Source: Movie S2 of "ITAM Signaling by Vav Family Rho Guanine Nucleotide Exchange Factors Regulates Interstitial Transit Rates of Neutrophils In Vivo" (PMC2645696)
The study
The authors use two-photon microscopy in living, anaesthetised mice to film neutrophils in the footpad after injection of the bacterium Listeria monocytogenes, and test what Vav family Rho GEFs (signalling proteins) do in these cells.

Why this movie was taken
It compares two genotypes side by side in the same tissue. Bone marrow neutrophils lacking Vav1, Vav2 and Vav3 (Vav-null; green, CFSE dye) and wild-type neutrophils (red, CMTPX dye) were injected in equal numbers into the blood of an infected wild-type mouse. Blood vessels are orange (injected high molecular weight rhodamine-dextran); collagen fibres are blue (second harmonic signal). One panel, a 3D view of a z-stack; planes are about 200 by 225 µm, 2.5 µm apart, and the box axes appear to be in µm. The printed clock runs from 0 to about 25 min 21 s, probably one stack every 41 s. The caption says imaging was 20 min after infection; the methods say cells were transferred 2 h after infection, so the start time is unsure. The lower-right bar is labelled Time.

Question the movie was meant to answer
How do Vav-null and wild-type neutrophils compare in their behaviour and movement in infected footpad tissue?

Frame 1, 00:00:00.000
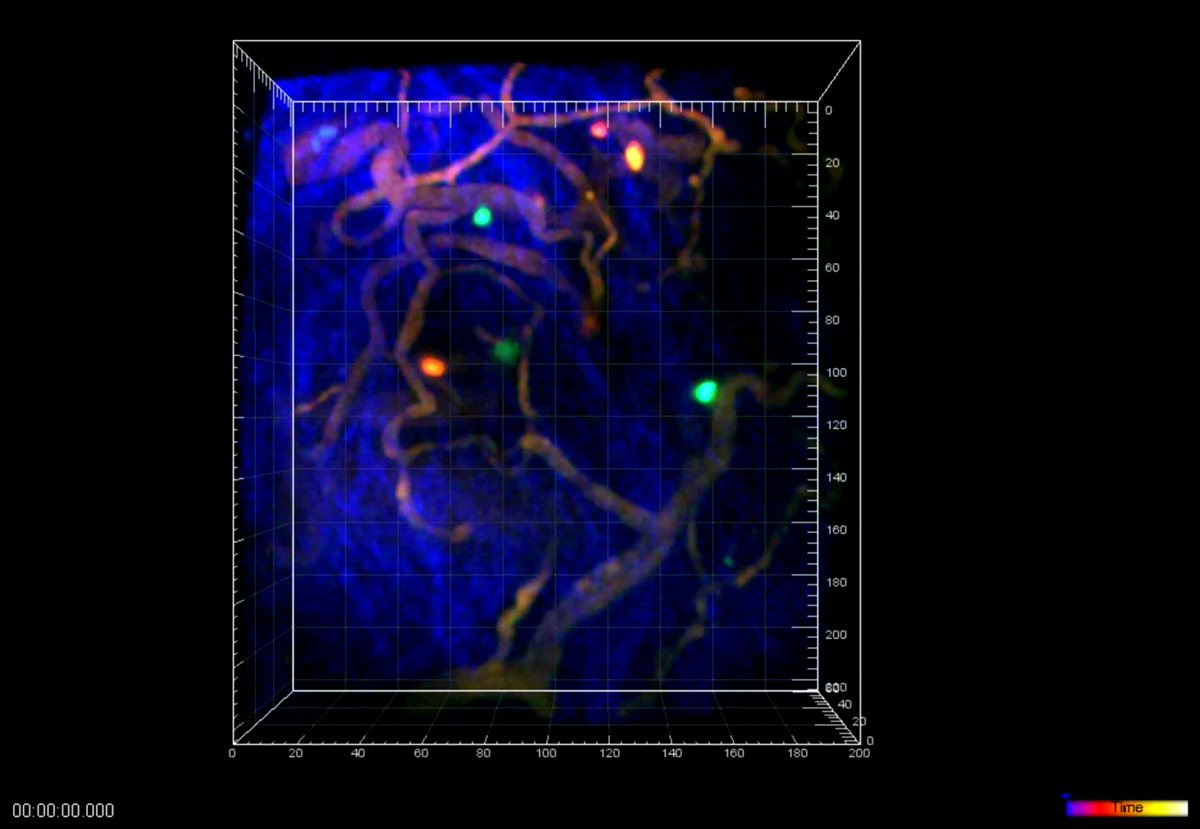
The system is the microcirculation of an infected footpad, where neutrophils leave the blood to reach *Listeria*. In inflamed tissue generally, neutrophils roll and arrest on venule walls, crawl to an exit site, squeeze through, then migrate amoeboidly among collagen fibres toward chemoattractants. Vav proteins activate Rho GTPases such as Rac, linking integrin and other receptor signals to actin, so their loss could impair adhesion, crawling, exit or steering. Because both genotypes share one wild-type host, a difference between them should come from the neutrophils themselves, though dye effects remain possible.

Rhodamine-dextran fills a branching network, from narrow capillaries to wider vessels that are probably venules, and mostly stays inside sharp vessel outlines, so the barrier still holds large molecules. Collagen second harmonic signal surrounds it. Few transferred cells are present: about three clear Vav-null neutrophils, one much dimmer, and about three CMTPX-bright, presumably wild-type cells, one of which is hard to assign by dye. Most are compact and round to oval, without obvious long protrusions. Several lie over or beside vessels, so both genotypes have reached this vascular bed, but this projection cannot show which are inside, attached or already outside. Motility cannot be judged from one frame.

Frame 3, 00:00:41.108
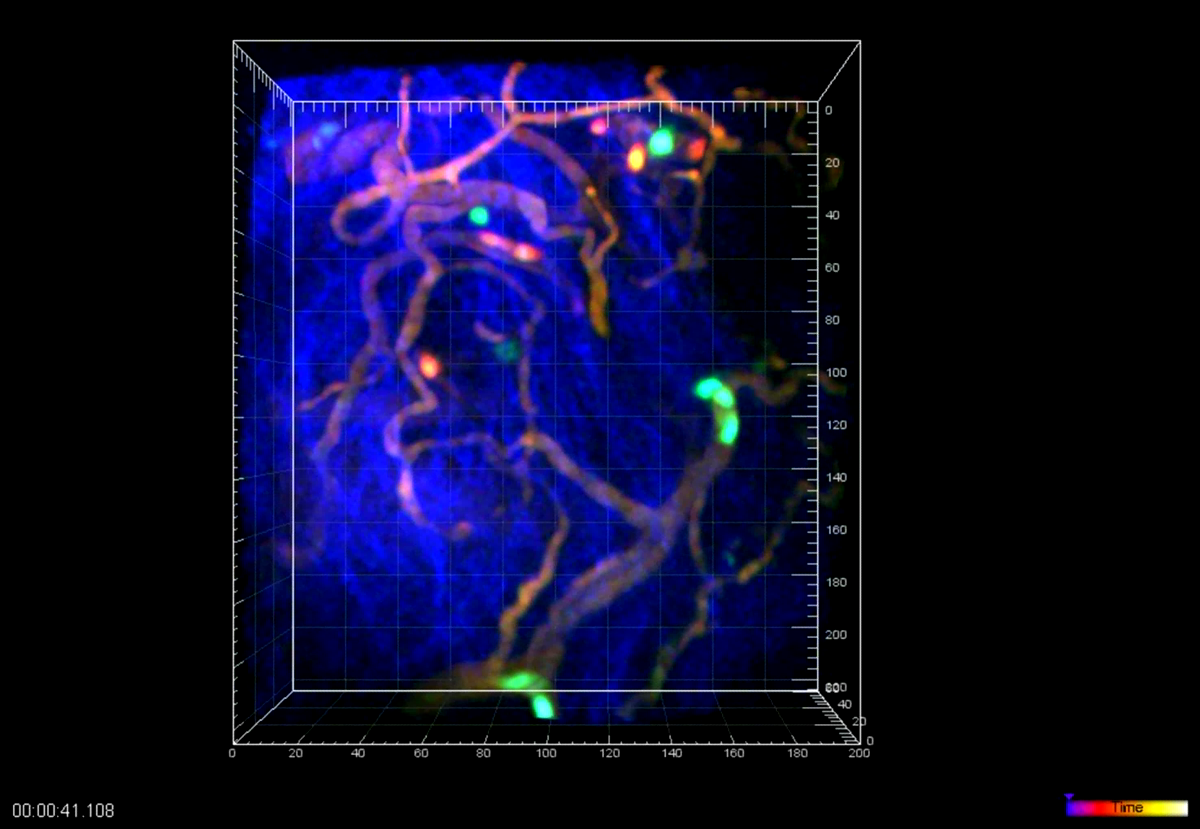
Blood flow is delivering neutrophils of both genotypes to this bed. In 41 s, CFSE-labelled Vav-null signals appear in two stretches of the wide, probably venular vessel and in the upper vessel cluster. CMTPX-labelled wild-type signals appear within one vessel and in the same upper cluster. Arriving this fast, and mostly along vessel courses, they were probably carried in and are rolling or briefly held on endothelium, rather than having crawled through tissue. The paired spots in single vessels may be one moving cell caught in successive planes, so they should not be counted as arrested cells.

The cells already present barely moved (about 1–2 µm), including both Vav-null and wild-type cells. One wild-type neutrophil beside a capillary did reorient its oval body, perhaps showing cytoskeletal activity without travel. So Vav proteins do not seem to be required to reach these vessels, but one interval cannot compare adhesion or crawling.

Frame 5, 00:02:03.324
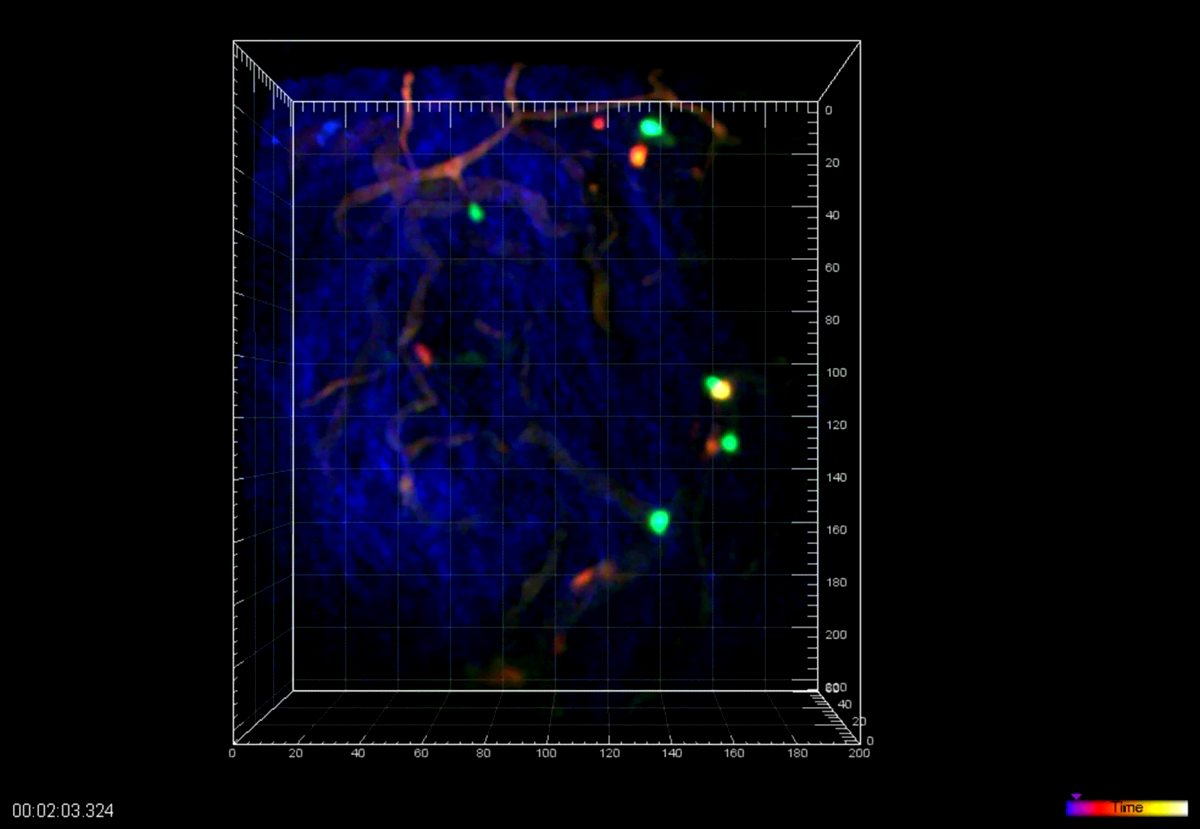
Blood-borne neutrophils are now sorting into those that pass through and those that stay. The wild-type pair in the upper vessel and the Vav-null signals at the lower end of the venule vanish within one interval, probably carried off by flow, while elongated wild-type signals streak through the venule's lower arm at changing places. Two Vav-null cells at the upper bend of the venule hold nearly the same places for about 80 s, so they look arrested, presumably through integrins, rather than rolling or briefly held. Vav loss therefore does not abolish adhesion here. Another Vav-null cell now sits at the venular junction, and CMTPX signal joins the arrested cells; the yellow-white spot is hard to assign.

Slower movement has also begun. In the upper cluster, a Vav-null neutrophil moves about 5 µm relative to the tissue (roughly 4 µm/min) with a faint trailing extension, while the capillary-side wild-type cell elongates and shifts about 4 µm. Both suggest crawling.

Vessels and collagen dim together, pointing to imaging rather than lost perfusion.

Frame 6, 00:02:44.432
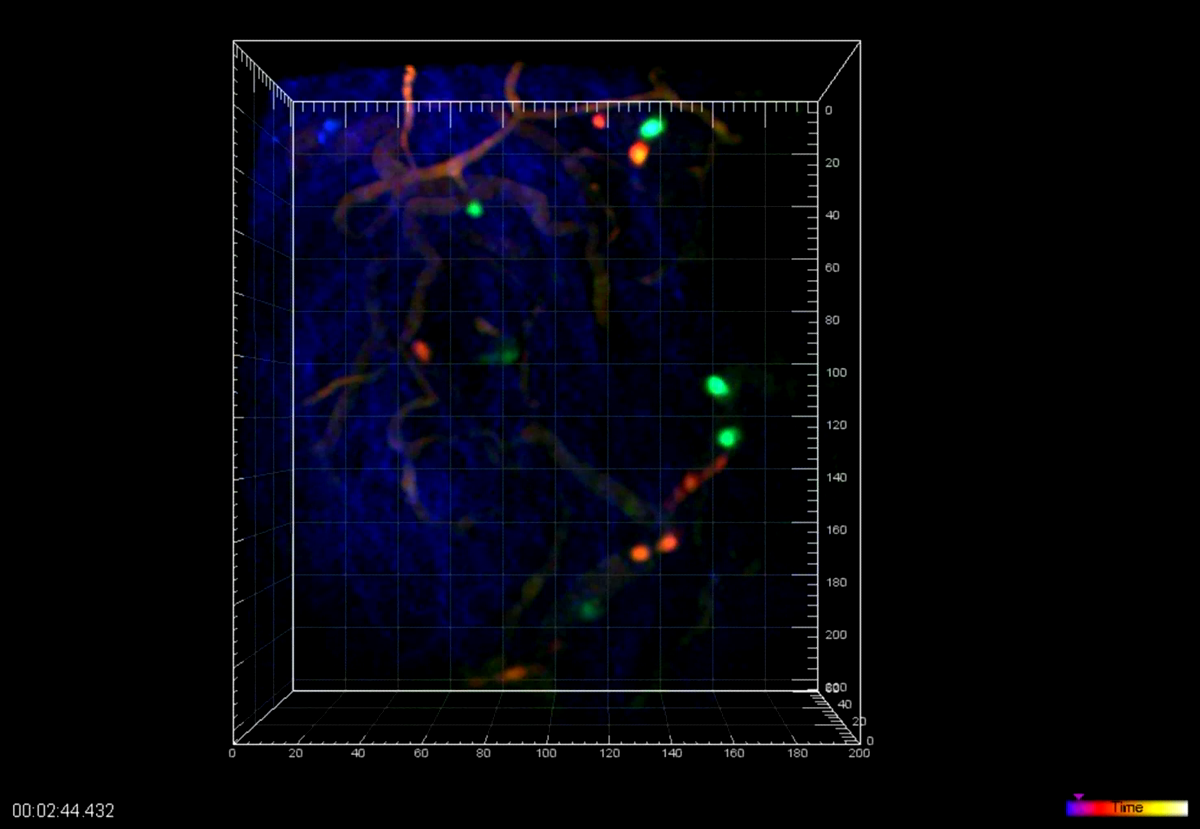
Flow and adhesion are still sorting neutrophils in the venule. The two Vav-null cells at its upper bend have held their places for another 41 s, to about 2 min in all, which strengthens the case for firm arrest. The CMTPX and yellow-white signals beside them have gone, so those were probably wild-type cells passing by rather than joining.

The Vav-null cell at the junction has also left, so it was not firmly held. A dimmer CFSE signal about 45 µm away in the lower arm could be that cell rolling, or a new arrival. Wild-type signals now string along the upper arm and occupy the junction, probably rolling cells, some perhaps recorded in more than one plane.

The suspected crawlers of both genotypes moved only about 1–2 µm, and the Vav-null cell lost its trailing extension, so their crawling is intermittent. A faint Vav-null cell among the capillaries has brightened and shifted roughly 10 µm, perhaps migrating or entering the imaged depth.

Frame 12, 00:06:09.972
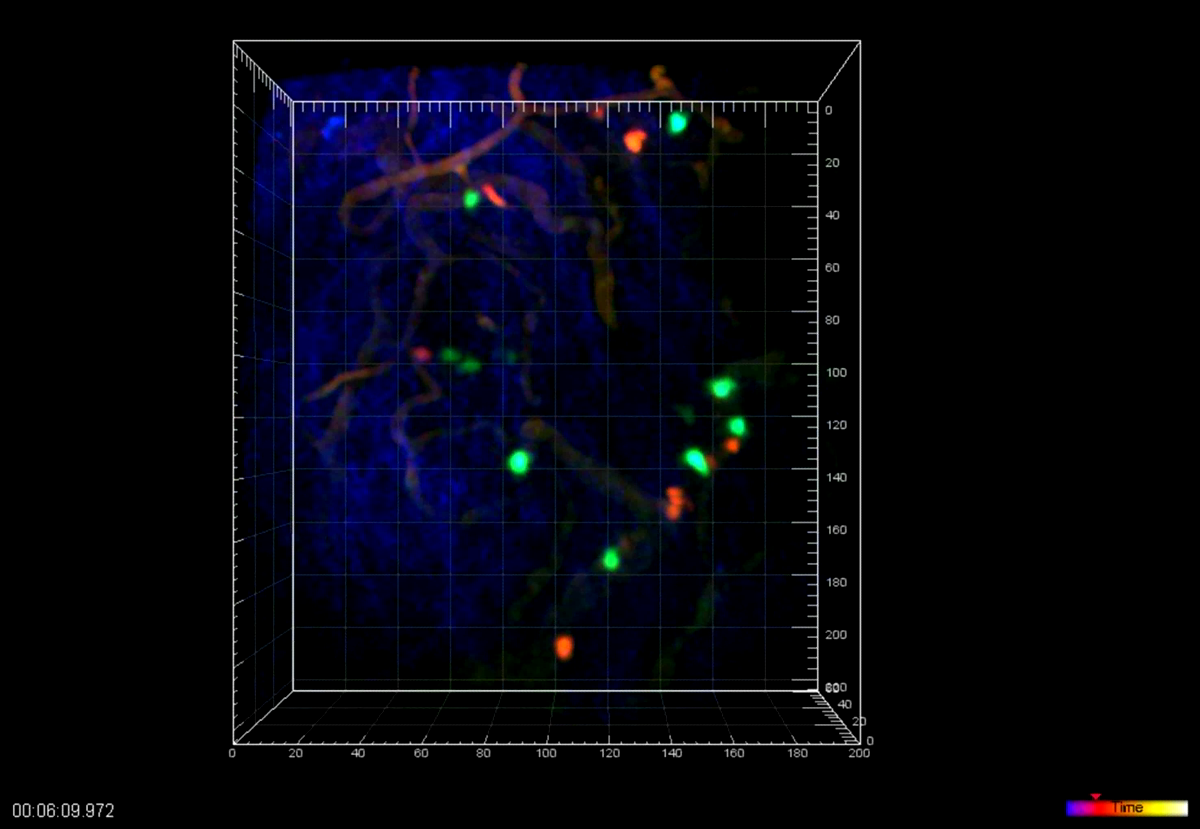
The venule is now capturing neutrophils, and Vav-null cells are clearly able to arrest. One in its lower arm has stayed within a few µm for nearly 3 min, another near the far end of the side branch for about 2 min, and a third joined the upper-bend pair about 40 s ago. Each appeared at once rather than crawling in, so flow probably delivered them. Wild-type cells also stick: one below the lower arm has held for 2 min and one beside the bend pair for at least 40 s, while those at the junction keep changing number and position, suggesting rolling or exchange.

Arrest gives way to slow crawling in some cells. The lower bend Vav-null cell crept about 4 µm, and the Vav-null cell in the upper cluster moved about 8 µm (2 µm/min) away from its wild-type neighbour, which shifted about 4 µm and became bent, probably repolarising. These distances allow for a slow tissue shift of about 2 µm.

Several faint Vav-null signals now lie among the capillaries, so the earlier 10 µm shift may not have been one cell. Extravasation remains unproven.

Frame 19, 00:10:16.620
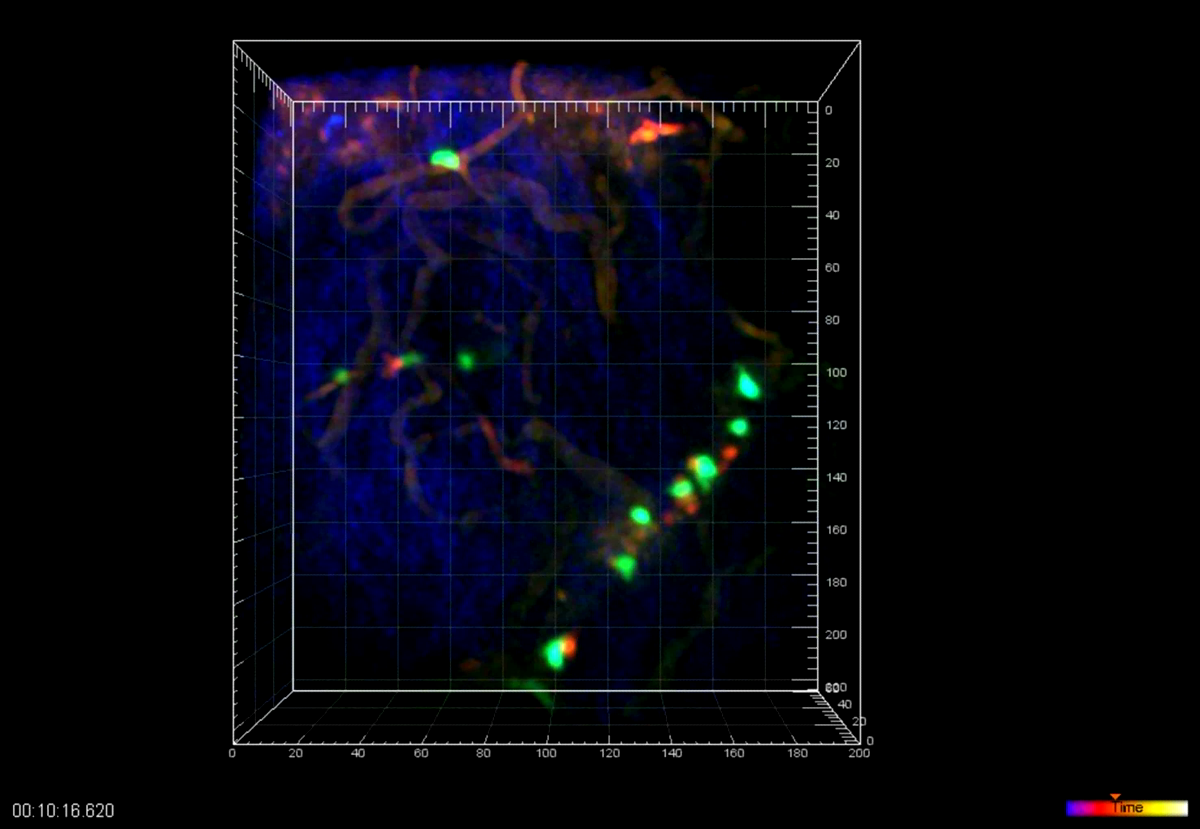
The venule has become a stronger trap for neutrophils of both genotypes, and its barrier is probably loosening. Bright Vav-null cells along it rise from about four to seven, and wild-type signals, mostly set between them in the upper arm, from about four to six; some lie against brighter Vav-null cells, so the wild-type count is less sure. One Vav-null cell appears within one interval beside a wild-type cell that has held for about 6 min, and the wild-type cell by the bend has held for nearly 5 min. Attachment is reversible, since the Vav-null cell at the end of the side branch held for over 3 min and then left. Another wild-type signal is stretched along a narrow segment, probably a cell deforming in transit.

Vav-null cells can clearly crawl: one in the upper vessels elongated, turned and travelled roughly 25 µm in 4 min. Among the capillaries, a wild-type and a Vav-null cell crept the same way at about 3 and 4 µm/min. The upper wild-type cell extended a long process.

From about 7:30, dextran-like haze builds around the venular junction and among the upper vessels, so the earlier reading of an intact barrier no longer holds. Collagen signal rises only slightly and tissue away from these places stays dark, which favours local inflammatory leakage over a general change in imaging.

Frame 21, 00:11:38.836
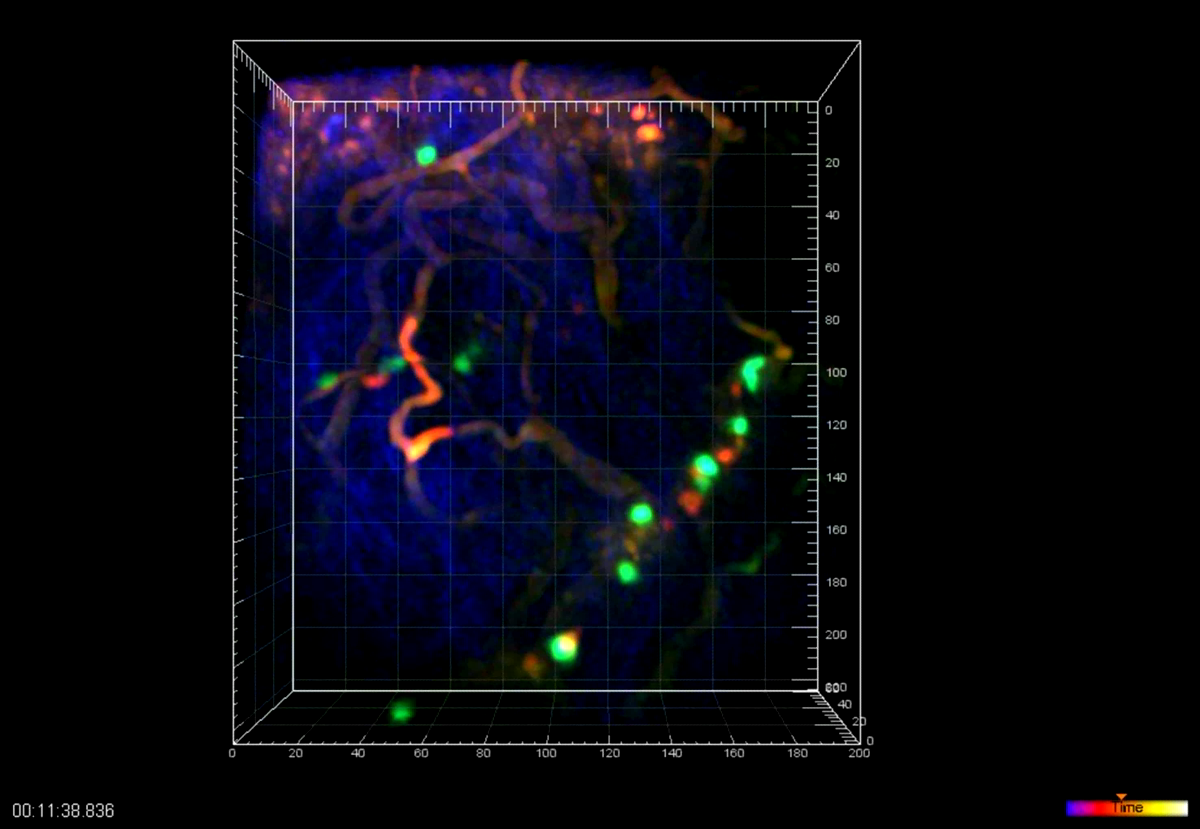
Capillaries are carrying wild-type neutrophils in bursts, while the venule mostly holds what it caught. The wild-type cell stretched in a capillary cleared within 41 s. In the next 41 s, CMTPX signal filled about 80 µm of a winding capillary, brightest at a branch. That is too long for one squeezed neutrophil, so it is probably a train of cells, or one moving cell recorded in successive planes. Neighbouring vessels did not brighten similarly, so dextran is an unlikely source.

In the venule, six of seven bright Vav-null cells remain; one left within 41 s. The uppermost bent and shifted about 5 µm, consistent with crawling.

Among the capillaries, two Vav-null cells and a wild-type cell between them crept the same way at roughly 4 and 7 µm/min, perhaps following one path or cue. The upper Vav-null crawler moved about 7 µm and now projects beside its vessel, which suggests but does not prove exit. The upper wild-type cell lost its long process, probably by retraction.

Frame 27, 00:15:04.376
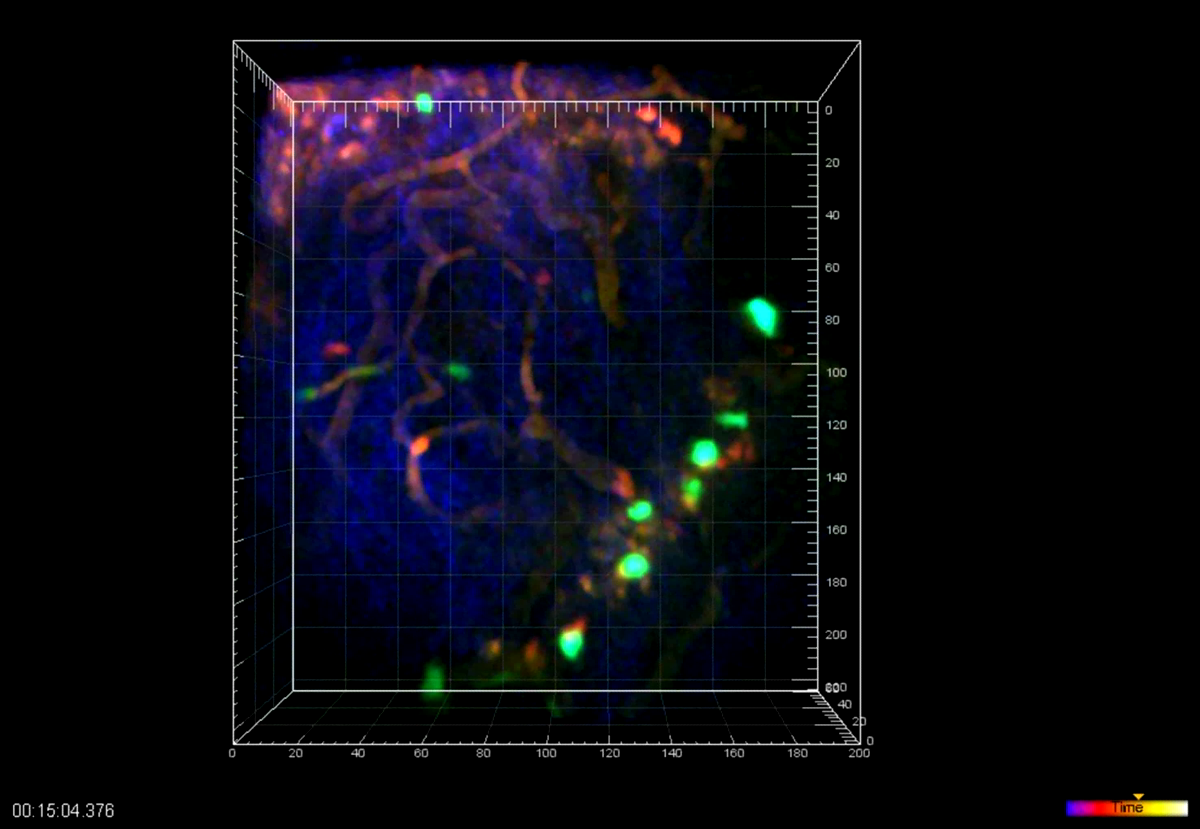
Several neutrophils have switched from holding on to persistent crawling, Vav-null cells included. The uppermost venule Vav-null cell stretched along the bend, rounded up and then crept away, covering about 28 µm of path in 3.4 min (roughly 8 µm/min), which could be an exit from the vessel although no wall crossing is resolved. The upper Vav-null crawler paused, then travelled about 20 µm away from its vessel, strengthening the case that it is extravascular, though depth is unresolved. Among the capillaries, the wild-type cell turned off and moved about 18 µm in 2 min, while its two Vav-null neighbours kept their course. Speeds overlap between genotypes, so Vav loss has not visibly blocked motility.

Adhesion persists in both genotypes. The other five bright Vav-null venule cells shifted only a few µm, one of them flattening into a bar, and wild-type signals are strung between them in about equal number; one wild-type cell has held at the junction for nearly 3 min. The wild-type capillary signal advanced toward the venule and then cleared, consistent with slow, squeezed transit. Several Vav-null signals appeared in a single stack only, including one with a long tail in the upper vessels, so they were probably rolling or flowing.

The haze grows around the junction and in the upper tissue, where round spots brighten while collagen signal stays level, which strengthens the case for leakage.

